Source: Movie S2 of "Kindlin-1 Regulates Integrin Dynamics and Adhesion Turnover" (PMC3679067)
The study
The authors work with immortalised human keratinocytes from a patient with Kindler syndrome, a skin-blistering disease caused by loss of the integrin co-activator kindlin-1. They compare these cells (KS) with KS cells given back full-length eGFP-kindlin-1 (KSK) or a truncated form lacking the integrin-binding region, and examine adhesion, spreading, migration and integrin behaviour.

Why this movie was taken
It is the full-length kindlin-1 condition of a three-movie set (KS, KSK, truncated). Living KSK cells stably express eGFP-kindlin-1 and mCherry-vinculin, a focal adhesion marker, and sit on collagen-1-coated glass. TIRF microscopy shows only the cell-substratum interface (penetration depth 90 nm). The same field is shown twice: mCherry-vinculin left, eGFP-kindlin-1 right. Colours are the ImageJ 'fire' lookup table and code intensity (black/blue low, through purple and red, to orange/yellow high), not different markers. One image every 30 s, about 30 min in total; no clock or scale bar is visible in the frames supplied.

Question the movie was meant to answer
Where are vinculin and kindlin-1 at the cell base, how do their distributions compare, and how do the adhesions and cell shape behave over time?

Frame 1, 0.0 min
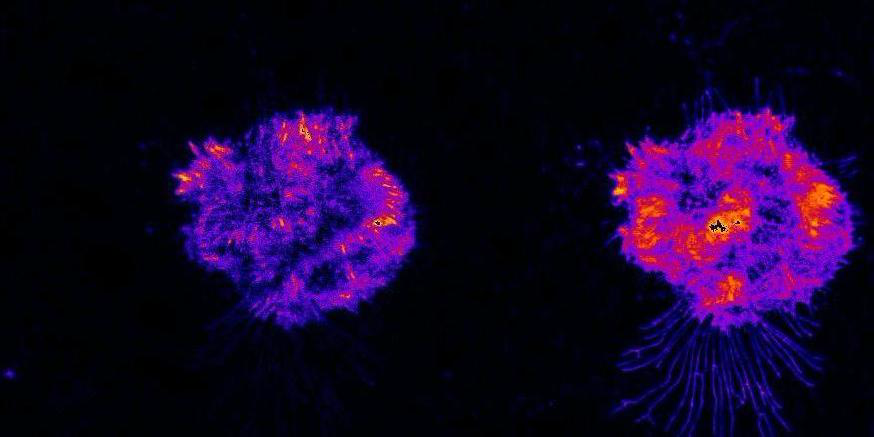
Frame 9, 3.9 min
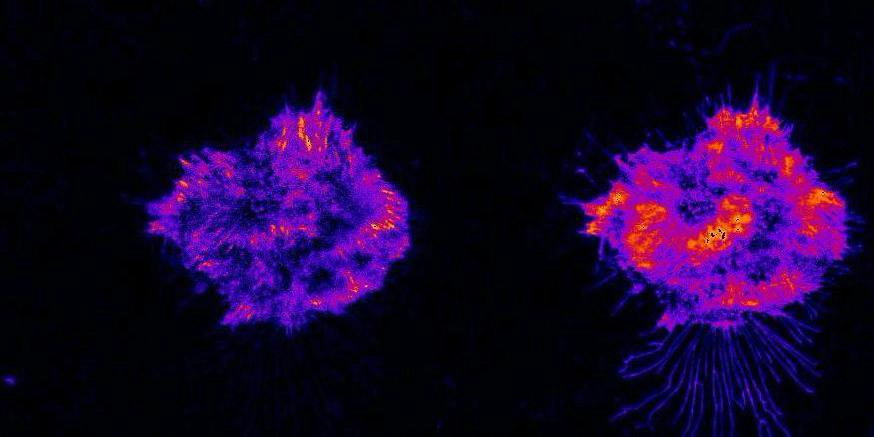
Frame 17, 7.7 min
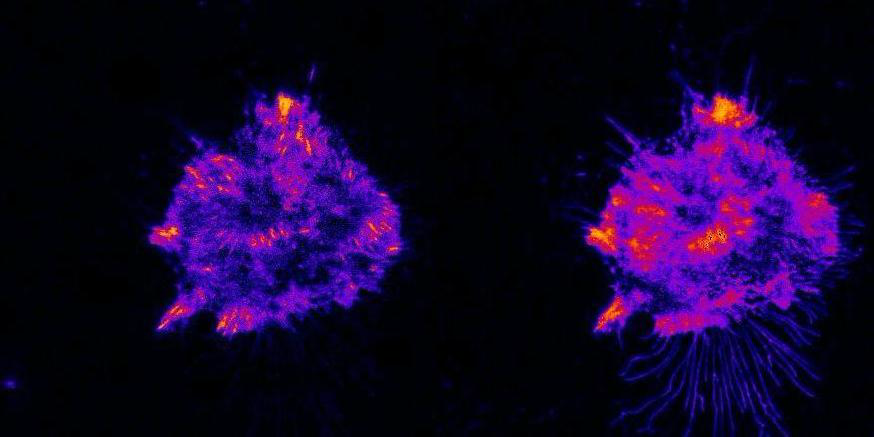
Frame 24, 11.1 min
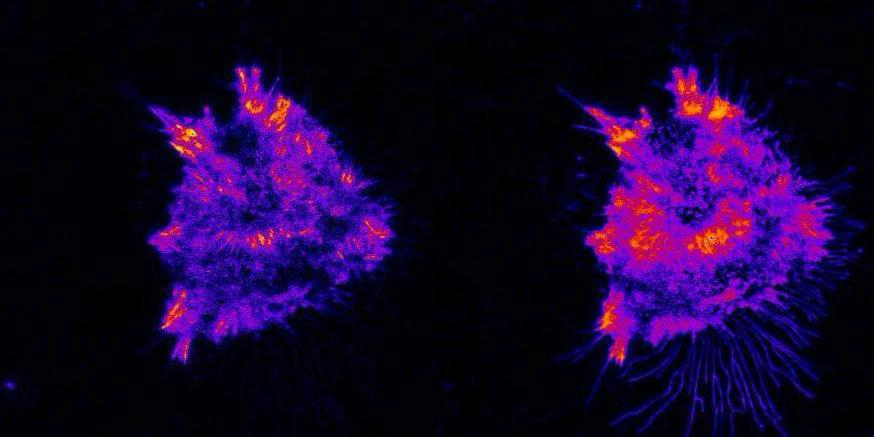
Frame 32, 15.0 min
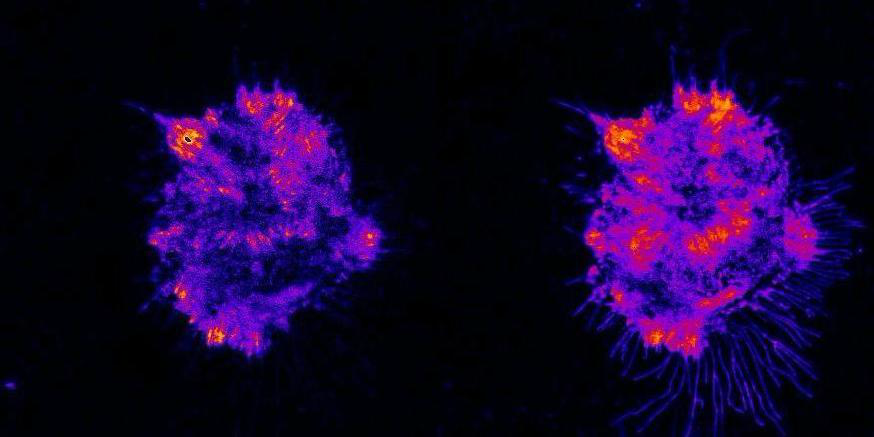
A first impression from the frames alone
A vinculin-poor kindlin-1 patch stays nearly fixed to the collagen for 30 min while the cell shifts over it. Seen: a kindlin-1 patch is already present near one flank at 0 min. By eye it stays at almost the same place on the glass through about 4, 18 and 23 min, and is brightest from about 25 min. Over the same time the cell footprint shifts by a large fraction of its diameter, so the patch's position relative to the margin changes. Vinculin never forms comparably strong streaks over it. Inference: a cytosolic pool, or membrane close to the glass because of the cell body, should travel with the body, so near-immobility favours a substrate-anchored structure. Established: keratinocytes can form long-lived integrin structures with little vinculin, such as hemidesmosome-like patches, flat clathrin lattices and reticular adhesions. Kindlin-1 accumulating on one of these would be a location not explained by focal adhesions. The notes treat the patch only as membrane-bound or cytosolic protein and do not use its immobility. Caution: one cell, positions judged by eye, and the body above may itself have moved less than the margin.

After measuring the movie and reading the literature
A fixed kindlin-1 patch under a creeping cell
In the one rescued skin cell filmed, a broad patch of the adhesion protein kindlin-1 stays put on the glass for 30 minutes while the cell outline shifts past it, but other parts of the cell base are about as still, and the paper already reports large kindlin-1 clusters lacking vinculin in this movie.

The test that would settle this claim, whether the patch is fixed to the collagen or merely lies under a body that hardly moves, cannot be done here. No nucleus, membrane, cytosol or integrin marker was filmed, there is one cell, and neither other movie is informative.

What can be seen is this. After correcting stage drift with a fixed debris spot, a wide-search tracker finds the patch within 9 px of its reference in 61 of 63 frames, while the footprint centre moves about 71 px, a third of the cell's diameter. The tracker correctly follows a synthetic patch made to travel with the footprint, which passes in only 18 of 63 frames. But a synthetic patch moving slowly, like the dark hollow at the cell centre, passes in 57 of 63. The patch therefore does not travel with the outline, but it could travel with a nearly still cell body.

Nor is it special. The central kindlin arc and vinculin row are about as still, and the patch's kindlin texture persists better than the interior median in three of four frame pairs and worse in one. This cell withdrew one margin and extended another around a quiet middle.

'Vinculin-poor' needs narrowing. Kindlin is high in all 63 frames. Vinculin is below the cell median in 42 of 63 but in the bottom third in only 8, and it shares fine texture with kindlin. The narrower statement holds: the patch lacks streaks as bright as the central row's in 62 of 63 frames. Bleed-through is not a likely cause of the shared texture.

The late brightening is partly suspect. Kindlin steps up between frames 51 and 52 inside a nearly rectangular, straight-edged block, while elsewhere the rise is gradual. Late refresh by the compressor is the likeliest cause, an inference.

The best reading is a broad kindlin-1 adhesive zone in the quiet centre, probably beta1-linked, at about even odds; close membrane over cytosolic kindlin-1 is a strong rival. Weak kindlin binding to beta5 argues against clathrin-lattice or reticular adhesions. A hemidesmosome-like patch is untested.

The source paper already holds the core: stable adhesions and surprisingly large kindlin-1 clusters, many without vinculin, are described for this movie, and Fig 5B shows this patch at five times. Left as new are one patch's displacement, its near-median vinculin and a warning about the block-shaped step.

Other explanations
1. Close membrane apposition or cytosolic kindlin under a body that itself hardly moved, about 38%. For: the dark hollow moves only about 15 px net and hollow-like motion is not distinguishable (57 of 63 against 61 of 63); cytosolic kindlin-1 is abundant. Against: vinculin is only near median there and fine texture persists.

2. Hemidesmosome-like beta4 patch, about 4%. beta4 was not imaged here; no evidence either way.

3. Flat clathrin lattice or reticular adhesion (alphaVbeta5), about 3%. Against: very low kindlin-1/2 binding to beta5, and loss of kindlin binding did not change beta5 localisation; vinculin is absent from such structures but not here.

4. Display or codec artefact for the whole patch, about 3%. Against: present from frame 1; no exact block copies between frames; the same bright areas in Fig 5B. For the abrupt frame 52 step an artefact is likely: straight block edges. Delayed codec refresh of a real gradual rise is an inference; the codec was not inspected.

5. eGFP bleed-through as the source of shared texture: disfavoured. The kindlin step has no vinculin counterpart and a bright eGFP neighbour in S3 is at background in mCherry.

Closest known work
PMC3679067 (opened, source; nearest): same cell and movie, reports stable, surprisingly large kindlin-1 clusters without vinculin as a distinct pool. Left as new: only the displacement of one patch in one cell, the finding that its vinculin is near median, and the block-shaped step. 
PMC9234671 (opened, passages): keratinocyte beta5 in flat clathrin lattices or focal adhesions; kindlin-1/2 bind beta1 but barely beta5. Differs: no fixed kindlin patch. 
PMC10920918 (opened, passages): non-canonical alphaVbeta5 adhesions lacking vinculin. Differs: other cells; no kindlin in the passages returned. 
PMC10225744 and PMC7438003 (not opened, abstracts only): reticular adhesions at clathrin lattices; hemidesmosome proximity partners.

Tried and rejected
Narrow-search drift tracking hit its limits and was redone. Single-peak patch tracking jumps between sub-peaks. The windowed centroid understates motion in synthetic controls, so it was replaced by wide-search template tracking. Texture displacement is unreliable at frames 1 and 63. Skipped codec blocks as the source of the patch: rejected. A recruitment wave at frame 52: disfavoured by straight block edges. S1 and S3 repetition tests: uninformative. One call failed on a library argument.

